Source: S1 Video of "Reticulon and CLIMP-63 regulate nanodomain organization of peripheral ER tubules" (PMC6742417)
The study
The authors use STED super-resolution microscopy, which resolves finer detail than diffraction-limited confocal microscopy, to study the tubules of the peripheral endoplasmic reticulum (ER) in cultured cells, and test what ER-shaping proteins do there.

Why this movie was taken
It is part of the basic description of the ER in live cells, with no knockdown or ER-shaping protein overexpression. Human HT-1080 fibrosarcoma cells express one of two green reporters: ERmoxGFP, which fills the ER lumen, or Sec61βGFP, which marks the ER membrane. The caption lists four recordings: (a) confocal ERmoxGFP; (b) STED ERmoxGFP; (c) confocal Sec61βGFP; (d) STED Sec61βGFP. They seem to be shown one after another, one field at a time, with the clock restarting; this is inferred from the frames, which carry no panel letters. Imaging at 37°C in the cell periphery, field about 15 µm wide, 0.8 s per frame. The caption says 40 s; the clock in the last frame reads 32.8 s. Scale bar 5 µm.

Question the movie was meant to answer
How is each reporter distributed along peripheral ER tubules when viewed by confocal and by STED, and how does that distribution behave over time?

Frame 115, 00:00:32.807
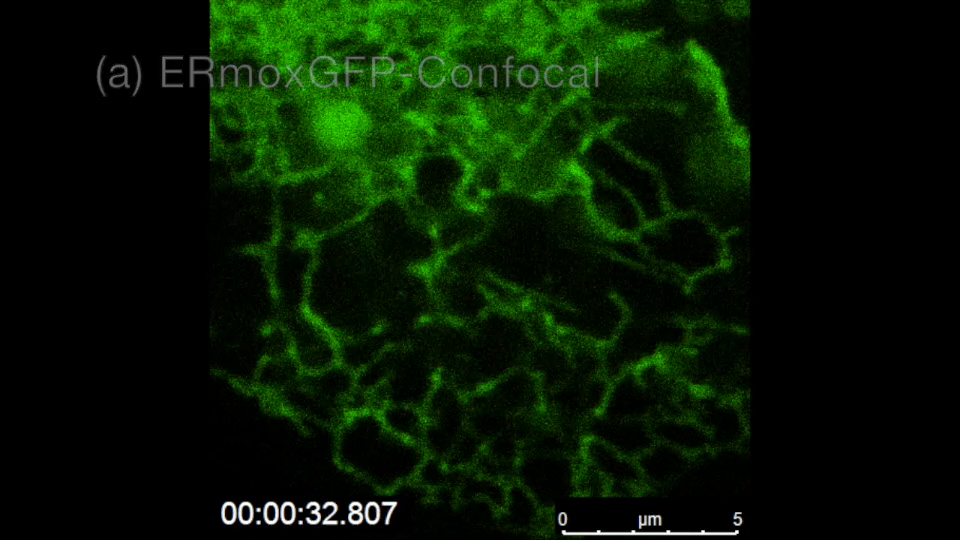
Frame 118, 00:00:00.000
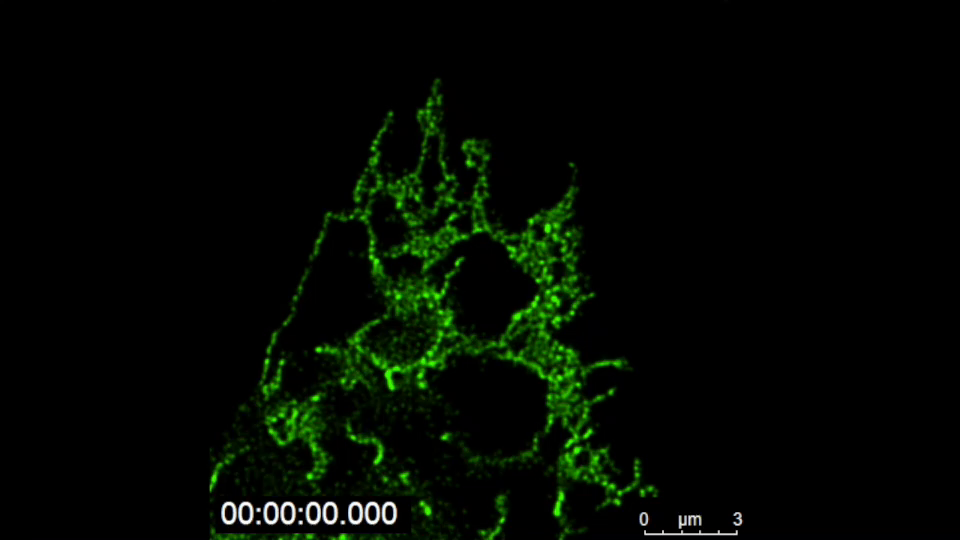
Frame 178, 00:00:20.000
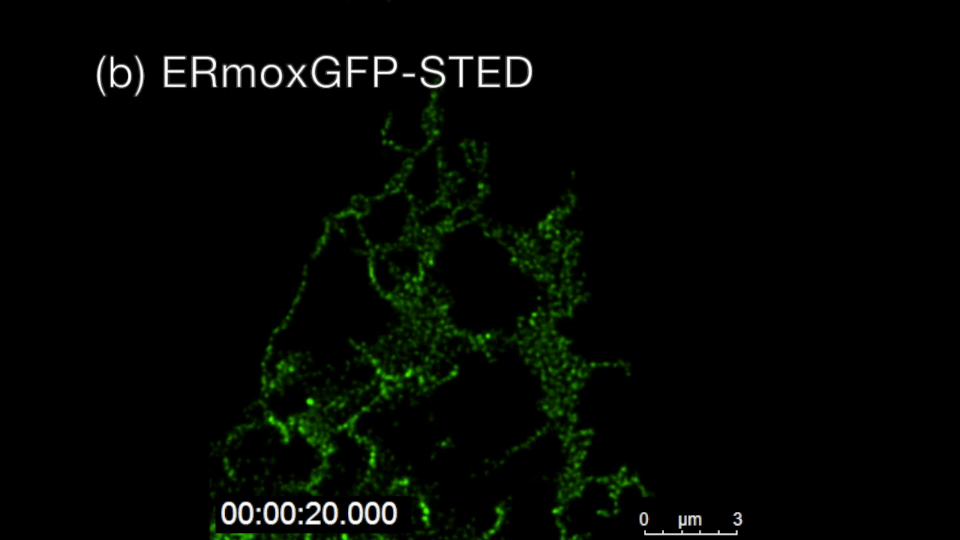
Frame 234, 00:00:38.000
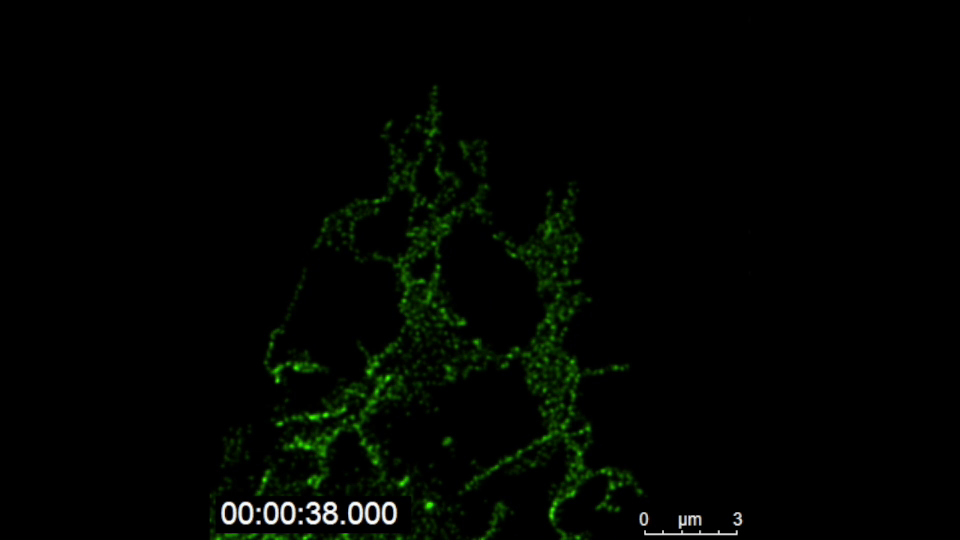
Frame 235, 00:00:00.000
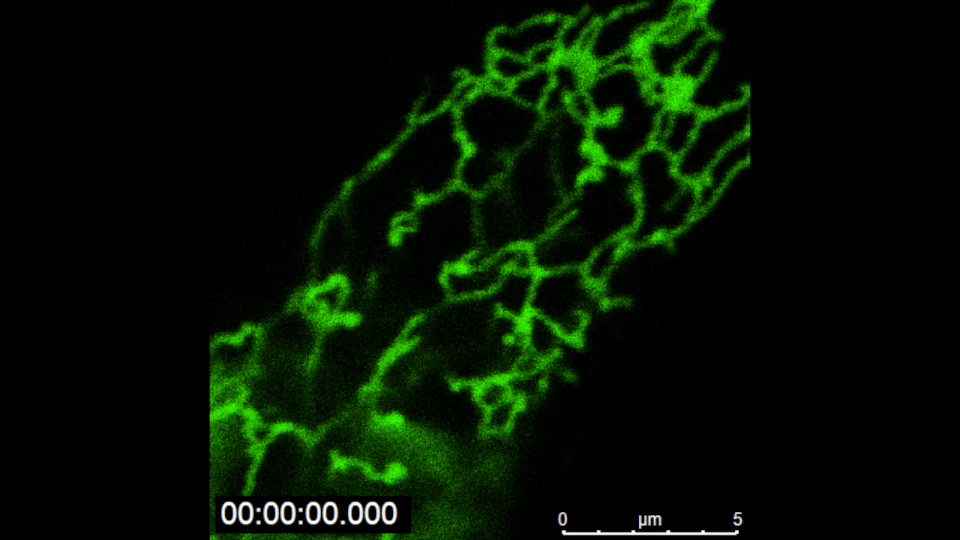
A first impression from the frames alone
Beaded pattern persists while individual beads do not hold their sites for one second. Seen: the long tubule stays in place and looks beaded throughout, with spots about 0.3–0.4 µm apart at the start, yet bead positions match between successive seconds no better than chance (notes). Inference: if the beads are real, lumenal swellings or content packets move or exchange faster than one second, so the tubule would have a characteristic spacing without fixed sites, perhaps from travelling constrictions or flow. Noise would give the same loss of registration, which makes this the key ambiguity.

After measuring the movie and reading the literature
Flickering ER beads can be image grain
On one thin ER tubule the bright beads change places every second as reported, but randomly placed image grain gives the same spacing and flicker, so this recording is no evidence for moving swellings or a built-in spacing.

What could not be tested comes first: the files hold no raw photon counts and no second detector, so grain is inferred from statistics.

Observation. In the STED lumen recording the long flank tubule stays in place and looks beaded in 39 one-second images. Its beads do not hold their sites: 42.8% of 355 have a neighbour within 0.065 µm one second later, against 42.3% by chance, and successive profiles correlate at 0.008. The correlation at two seconds is slightly raised (0.075), and a weak fixed profile appears if the tubule's end is included. The first reader was right about what is seen, for one tubule in one cell.

Interpretation. A characteristic spacing with moving beads is not supported. Spacing varies by 40% with no second autocorrelation peak. Contrast falls over 39 frames from 0.554 to 0.088, as independent noise predicts (0.089); injected fixed beads of 40% depth would have exceeded that law by 1.4-2.1 fold, though weak swaying ones might be missed. Isolated specks off the ER give the grain shape; scattered at random on a uniform line, they reproduce spacing (0.326 vs 0.334 µm) and contrast (0.59 vs 0.55). A short second tubule in the same cell also follows the noise law. Raw STED tubules in S1 Fig are speckled where the deconvolved ones are beaded.

Results against a pure-grain reading limit the claim. Contrast did not rise as the cell bleached. A deconvolution simulation gave too-fine spacing. The dotted sheet and one Sec61β tubule keep more structure on averaging than noise allows (2.02 and 1.76 fold). In the 40 ms movies all six tubules flicker (lag-one correlation 0.03-0.21), but five of six keep a fixed pattern, 2.2-4.7 fold above the noise law. With that pattern removed, nothing correlates between 40 ms and 1 s, so no movement is seen; faster exchange is untested. The paper's blob elongation after RTN4 loss and protein puncta at lumen minima (Figs 2, 3, 5, S2) also indicate real structure in other data.

Paper and literature. The source already calls these densities highly dynamic, with rapid oscillations, citing this video, on stable nanodomains, and plots fast kymographs (Fig 6). What is left as new is a caution: a single live frame of this recording should not be read as a bead map, and its second-to-second reshuffling is not evidence for flow or travelling constrictions. Cause and mechanism remain inferred. Splitting one tubule's photons between two detectors would decide it.

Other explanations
A. Real swellings or packets redistributing faster than a frame: about 7% as the main cause. For: the authors report rapid oscillations; diffusion over 0.3 µm takes milliseconds (inference), so changes below 40 ms are untested. Against: grain is sufficient; no travelling shift; in S3/S4, with the time mean removed, correlations are -0.07 to 0.07 from 40 ms to 1 s, so no motion timescale is seen.
B. Weak fixed sites hidden under flicker: about 75% as a minor component in other recordings. For: 5 of 6 fast tubules exceed the noise law by 2.2-4.7 fold at 85 frames (each p<0.005) and the Sec61β tubule by 1.76; pairwise r 0.05-0.23 in those five, i.e. roughly 5-23% of single-frame variance persists. Figs 2, 3, 5 and S2 show blob length changing with RTN4 loss and protein puncta falling preferentially in lumen minima, which pure grain would not give. Against: 1 of 6 shows none (1.12, p = 0.29), and neither lumen tubule in b does. Tilt, focus or width gradients could mimic it; authors chose the displayed tubules.
C. Stable beads lost by tracking or sway: about 8%. Against: injected 40% beads survive 3 px jitter (1.43 versus 0.89 real). For: 20% beads at 3 px jitter give only 1.18.
D. Repeated frames, saturation or drift: rejected.

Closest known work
Nearest: PMC6742417 (source, opened). Same movie; states rapid oscillation on stable sites. Left over: a registration test, noise law and grain model for one S1 tubule, which is a caution and not a new biological finding.
PMC6314542 (opened at passages): live STED, sub-second nanoholes in sheets, shot-noise simulation for holes; no tubule-bead registration in the passages read.
PMC11643642 (opened at passages): flow model finding tubule pinching too weak to explain reported transport; no bead imaging.
PMC5553083 (opened at passages): Huygens on weak confocal signals can erase real structures; related caution, not STED beads.
PMC11751374 (opened at passages): Richardson-Lucy amplifies noise near the resolution limit; theory.
PMC11935122 (opened at passages): denoised low-light ER STED; no bead analysis found.
PMC6876568 (listing only): reticulon-driven constriction. The GI-SIM and particle-flow papers cited by the source were not found in searches.

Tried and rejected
First trace left the tubule in five frames, replaced by a corridor trace. First S3/S4 kymographs included arrow markers and end gradients; repeated with markers masked and ends trimmed. First Richardson-Lucy run failed on a keyword; the rerun gave too-fine spacing. Smooth-Gaussian grain was too coarse. My first draft treated the sheet dots as showing pure noise and did not use Sec61β at tubule level; the averaging test run afterwards went against noise alone in both, so the claim is narrowed to the lumen tubule.

